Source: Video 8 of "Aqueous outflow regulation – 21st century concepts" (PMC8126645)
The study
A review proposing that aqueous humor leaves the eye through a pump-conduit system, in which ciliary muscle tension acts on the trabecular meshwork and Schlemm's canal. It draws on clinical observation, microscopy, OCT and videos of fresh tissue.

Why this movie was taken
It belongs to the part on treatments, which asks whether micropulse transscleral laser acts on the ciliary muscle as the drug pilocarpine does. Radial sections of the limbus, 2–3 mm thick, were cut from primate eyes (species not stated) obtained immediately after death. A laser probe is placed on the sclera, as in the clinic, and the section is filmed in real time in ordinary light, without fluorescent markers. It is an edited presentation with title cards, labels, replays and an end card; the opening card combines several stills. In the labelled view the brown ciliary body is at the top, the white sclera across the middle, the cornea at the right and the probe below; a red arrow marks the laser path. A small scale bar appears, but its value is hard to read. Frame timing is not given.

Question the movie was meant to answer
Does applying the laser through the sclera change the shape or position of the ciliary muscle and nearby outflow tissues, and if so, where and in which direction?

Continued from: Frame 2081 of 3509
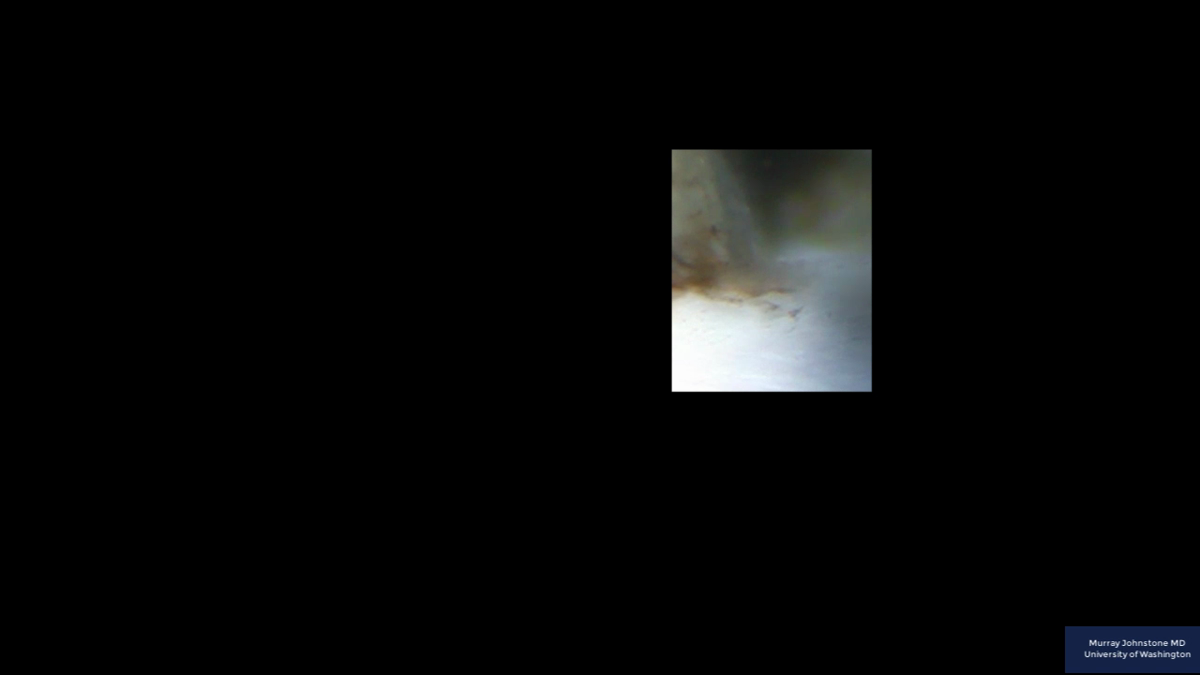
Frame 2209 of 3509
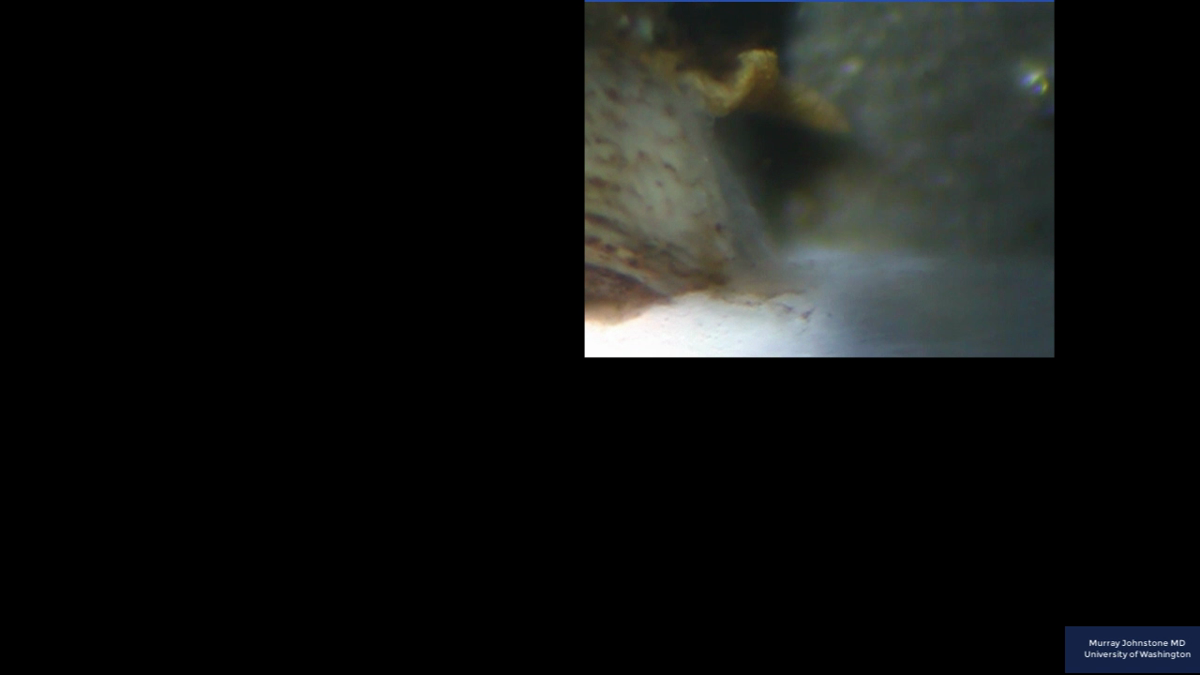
The tissue around the scleral spur shows no response in this stretch, which is a held pre-exposure view until a new replay starts at its end. The strands are still long and separate, and the muscle tip, the anterior face and the pigmented specks in the neighbouring sclera all hold their positions. The reddish tint of the muscle base is just beginning to fade, before any tissue has moved.

The caption now places the spur at the muscle tip, just behind the meshwork. From other work, longitudinal muscle fibres anchor on the back of this stiff collagen and elastin ridge and many meshwork sheets on its front, so backward rotation of the spur spreads the sheets. It is therefore the likely link between the shrinking bundles and the backward shift I described at the meshwork.

Motion in the sclera beside it could be a pull from the muscle or shrinkage of heated collagen. White sclera that shifts without turning tan would favour a pull, but that pull could still come from coagulated bundles.

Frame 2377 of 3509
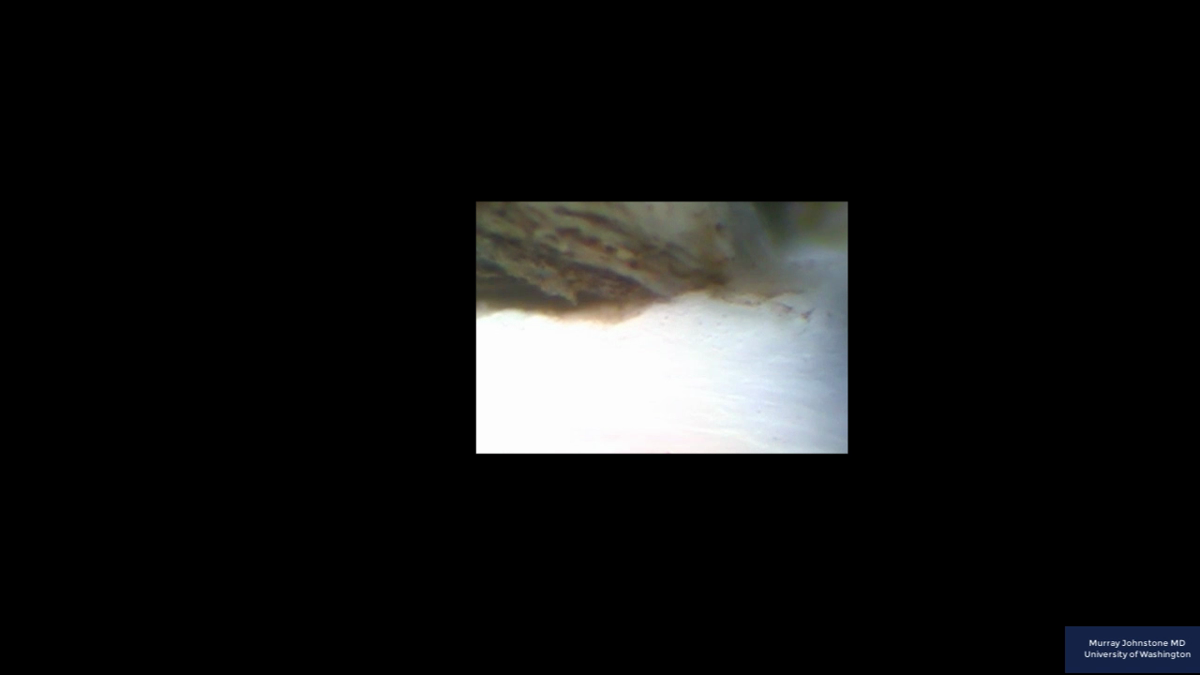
The backward pull on the outflow tissue appears together with its likely source. As the outer muscle bundles crumple and turn pale, the muscle tip, the root of its anterior face and the pigmented specks beside the meshwork all slide back toward them. The shift grows as the crumpling deepens and stops when it stops, so the two are probably linked mechanically.

The sclera around those specks stays white while it moves, which favours traction over heating at that spot. About a fifth of the shift is complete before the tan scleral zone clearly deepens, so shrinking muscle probably starts the pull; most of the shift then overlaps with the scleral change, and shrinking collagen there could add to it.

The limbus also bows inward while the strands shorten and settles partly back afterwards, whereas the backward shift is almost fully kept. Reversible thermal swelling or bending under heat could explain the first, permanent shrinkage the second.

Just before the bundles change shape, the base loses its reddish tint, which fits aiming light being switched off as firing starts. The restored strands now mark another replay, not recovery.

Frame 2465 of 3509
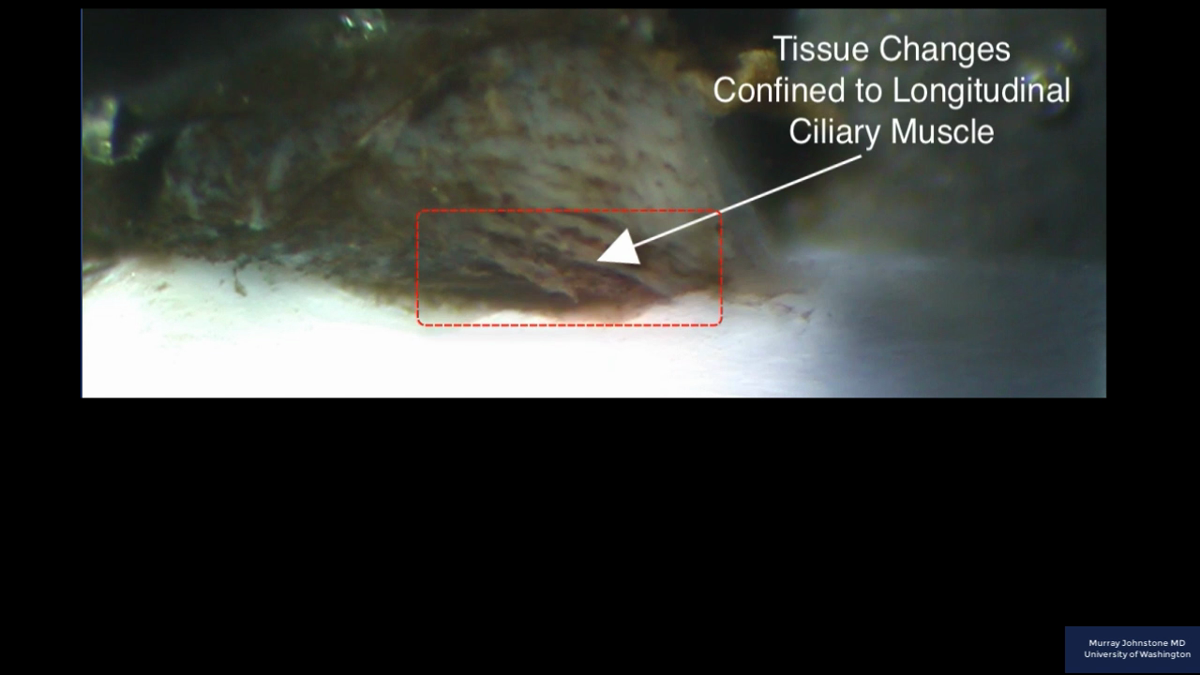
The response is concentrated in the outer, longitudinal part of the ciliary muscle, probably because its pigmented partitions are the first strong absorber the beam meets after the sclera. In another replay of the exposure, those bundles crumple and pale, the tan scleral zone deepens and then nearly stops, and the tissue beside the meshwork moves backward. The wider view that follows shows the strands separate again, so it is a pre-exposure reference, not recovery.

The caption says the changes are confined to longitudinal muscle. The inner bundles, probably the radial and circular parts, keep their texture, but "confined" is too strong: the neighbouring sclera changes too, and inner bundles are dragged outward toward the knot.

This pattern differs from what pilocarpine should do. From other work, the drug activates muscarinic receptors throughout the muscle, and circular fibres would move its inner edge inward and forward. Here the middle of the muscle moves outward and stays there, while its innermost border is only lifted briefly with the wall. The local response probably reflects where heat is deposited, not selective activation of living fibres.

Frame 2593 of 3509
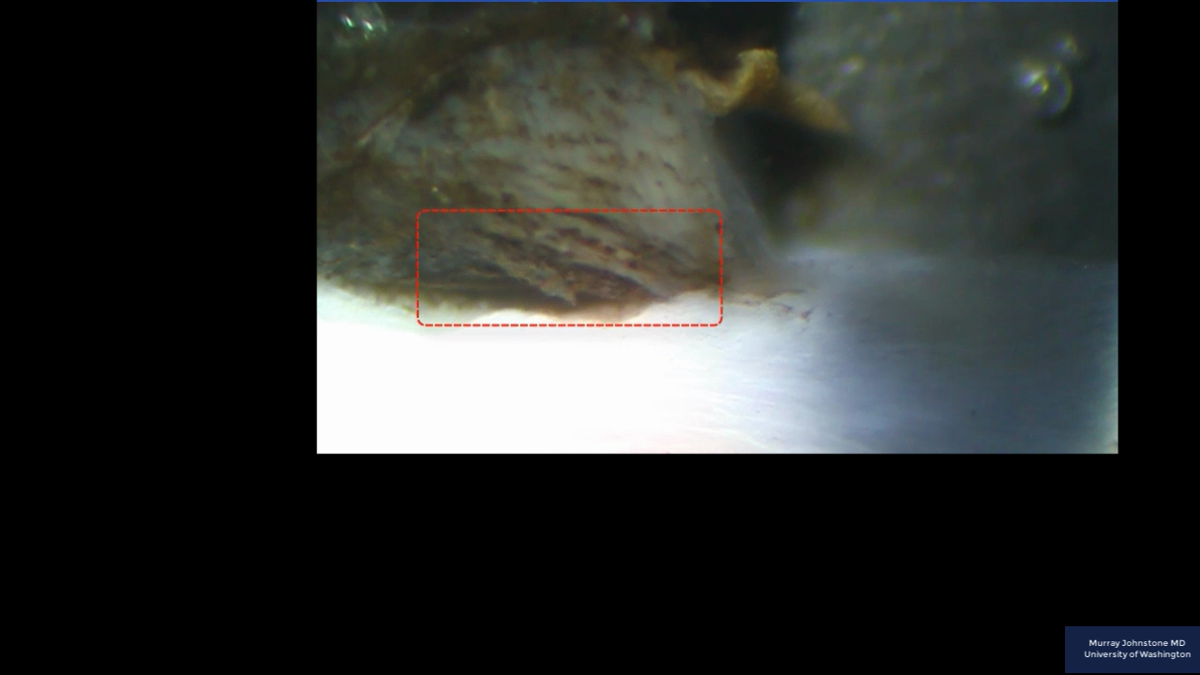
The longitudinal muscle has not yet shrunk in this stretch, although another replay of the exposure has begun. Its outer strands remain long and separate, the inner scleral border is not tan, and the pigmented specks beside the meshwork hold their places.

The muscle base does lose its reddish tint while its strands keep their form. That supports aiming light as a large part of the tint: coagulation should also cloud and contract the bundles. Slight early protein change cannot be excluded, but colour loss alone should not be counted as the tissue response.

The closer view leaves out the posterior muscle and neighbouring sclera that were visible before exposure. From other work, elastic tendons join the muscle's posterior end to the choroid, so shortening along its whole length should pull that end forward as well as the spur backward. Without it in view, this replay cannot distinguish such two-ended shortening from local shrinkage at the base.

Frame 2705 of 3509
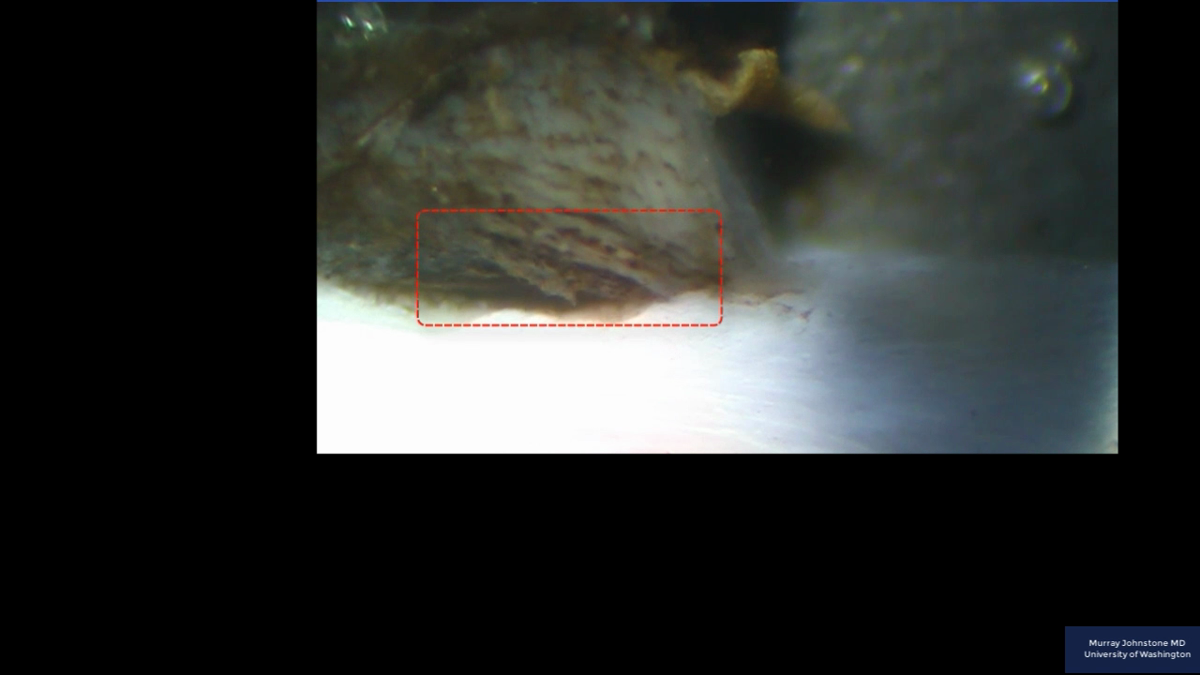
The outer longitudinal bundles shrink toward the heated patch from both sides, which is easier to see now that this replay has run its course. The front strand's anterior end draws back, and the strand behind it bunches forward, leaving the dark gap on its posterior side. Most of the front strand's retraction comes early, while the knot goes on paling. The tan scleral zone deepens later and then nearly stops, and the tissue beside the meshwork again shifts backward.

Such convergence fits heated protein and collagen shrinking around a local hot spot. Contracting muscle could also draw in both ends, but the inner bundles do not shorten along their own length: they are dragged outward toward the knot, less so with distance from it. No charring and no clear gas bubble appear, though one tiny ring-like spot in the posterior strand is unresolved. The visible tissue therefore probably passed the roughly 60–70 °C at which collagen shrinks without widespread boiling.

The separate strands at the end belong to yet another replay. The base has again lost its reddish tint before any shrinkage, consistent with aiming light.

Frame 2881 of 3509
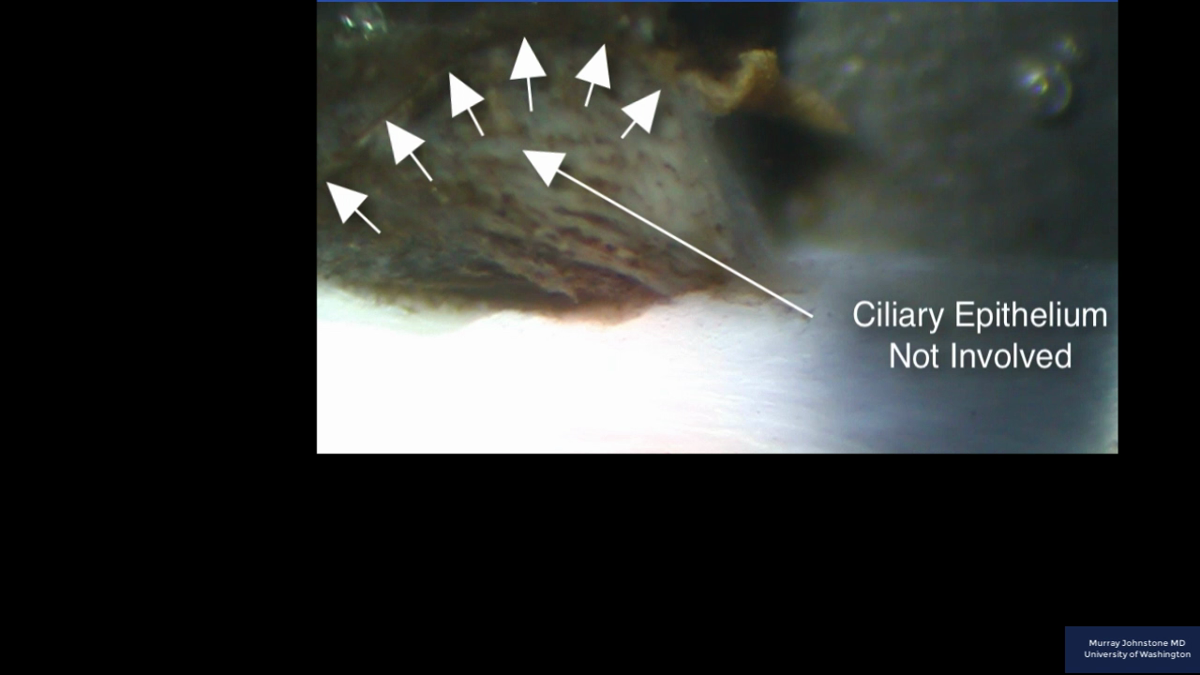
The visible injury stays in the outer longitudinal muscle and adjoining sclera. As this replay finishes, strands pale and bunch first and the tan scleral zone deepens afterwards, while the inner muscle keeps its streaked texture. A bright speck there shifts outward and forward toward the heated patch; it also brightens like a glint, but the streaks around it move too, so uncoagulated muscle really is dragged.

The caption says the ciliary epithelium is not involved, with arrows fanning out toward the muscle's inner border. But the strands are separate again: the view behind the label is pre-exposure and cannot itself show sparing. The epithelium is not resolved here. A later review argues that micropulse light does not penetrate as deep as the epithelium (PMC10607137), which this view neither supports nor refutes.

From other work, this two-layered, partly pigmented epithelium secretes aqueous, and continuous-wave laser lowers pressure partly by destroying it. Muscle and scattering probably shield it here, favouring an effect on outflow. Yet milder heat could impair its ion pumps or tight junctions without visible coagulation.

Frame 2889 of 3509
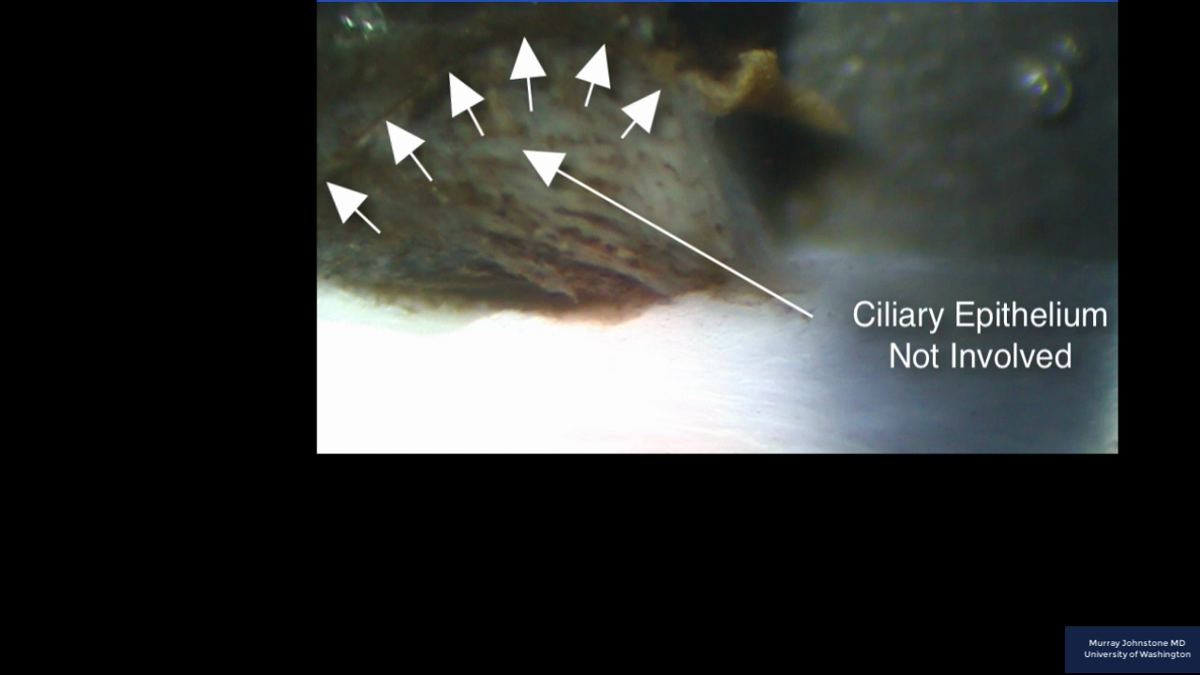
The tissue did not visibly change over this very short interval. The longitudinal strands stay long and separate, the inner scleral border is not tan, and the muscle tip, the root of its anterior face and the specks beside the meshwork all hold their places. The base keeps its reddish tint, so this still looks like the pre-exposure state, possibly as a held frame.

The stillness therefore says nothing new about whether the ciliary epithelium escapes injury. A fair test would follow the muscle's inner border through an exposure, then check the epithelial cells by histology or dye exclusion, because lost barrier or pump function need not alter their appearance in ordinary light.

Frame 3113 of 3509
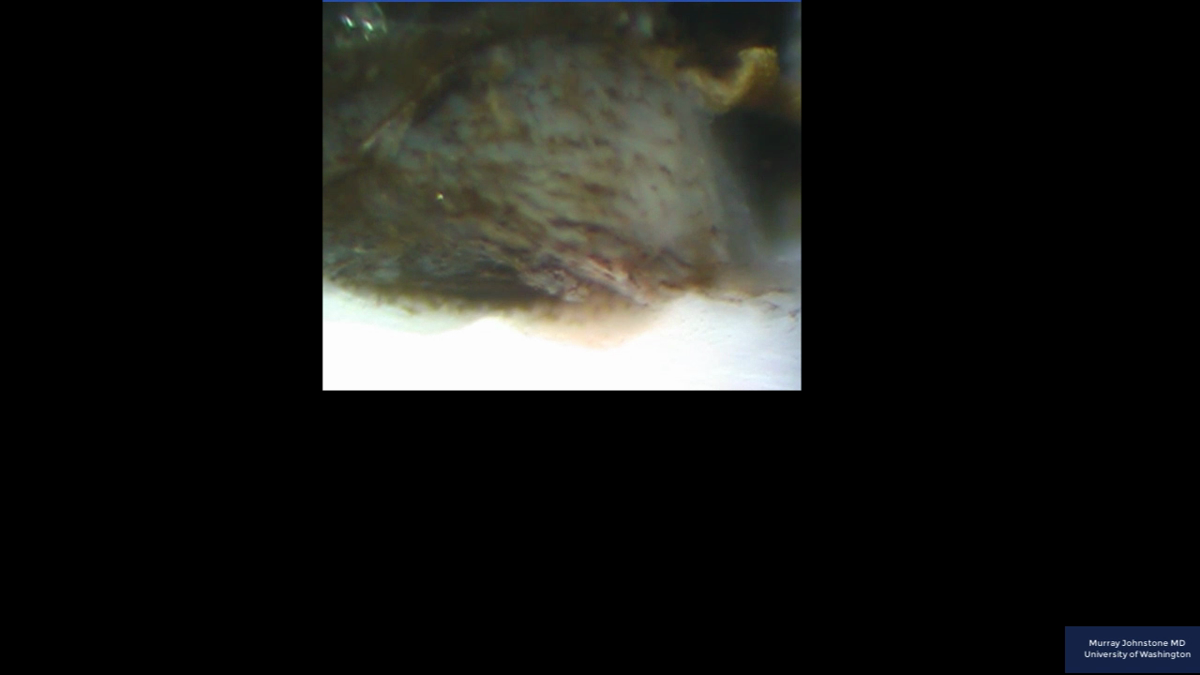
The longitudinal muscle and adjoining sclera change while the muscle's inner border keeps its outline, and this time the border is unlabelled and in view through two replays of the exposure. That gives the caption fairer support: no visible coagulation reaches the epithelial side, though cell injury remains unresolved. Again the strands bunch and pale while the tan scleral zone is shallow, then that zone deepens, and the muscle tip and meshwork tissue slip backward.

The reddish tint returns in both passes just as the strands stop shortening. Aiming light that stops during firing and resumes afterwards would explain this, so the shrinkage probably lasts exactly as long as the heating. What follows is a cooling test of the response. The inner border, lifted inward with the limbal wall during heating, sinks almost back to its starting level, so that part was reversible. The strands stay crumpled and the backward shift is almost fully kept.

Lasting shortening without continued heating favours denatured protein and collagen, but smooth muscle could sustain contraction for longer than this clip. The restored strands between passes are only the replay reset.

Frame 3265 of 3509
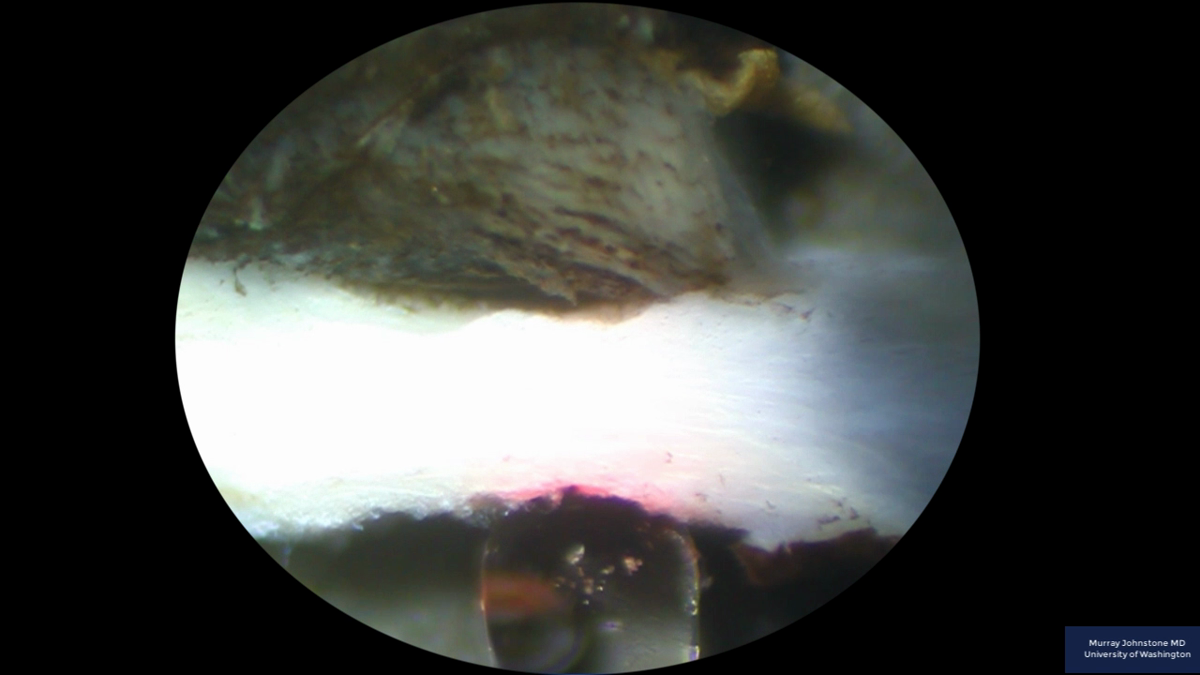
The longitudinal muscle again shortens around the heated patch, and this wider replay includes more of the posterior muscle. While the outer strands bunch and pale and the tan scleral zone then deepens, muscle just behind the knot creeps forward toward it, muscle farther back moves less, and a dark fleck in the far posterior sclera stays in place. Shortening along the muscle's whole length should probably have drawn the posterior part forward more strongly, so this fading favours local shrinkage, though the choroidal end is not clearly in view. The bright speck and neighbouring streaks in the inner muscle again move toward the knot, consistent with uncoagulated tissue being dragged.

The sclera against the probe shows no obvious coagulation, consistent with collagen absorbing little of the light, although overexposure hides the middle of the wall. The glow at the probe dims when the muscle base loses its tint and brightens when the tint returns, which supports aiming light that pauses during firing. It never disappears, so some of it is probably tissue colour or other stray light. The strands are separate again now, at the start of another replay.

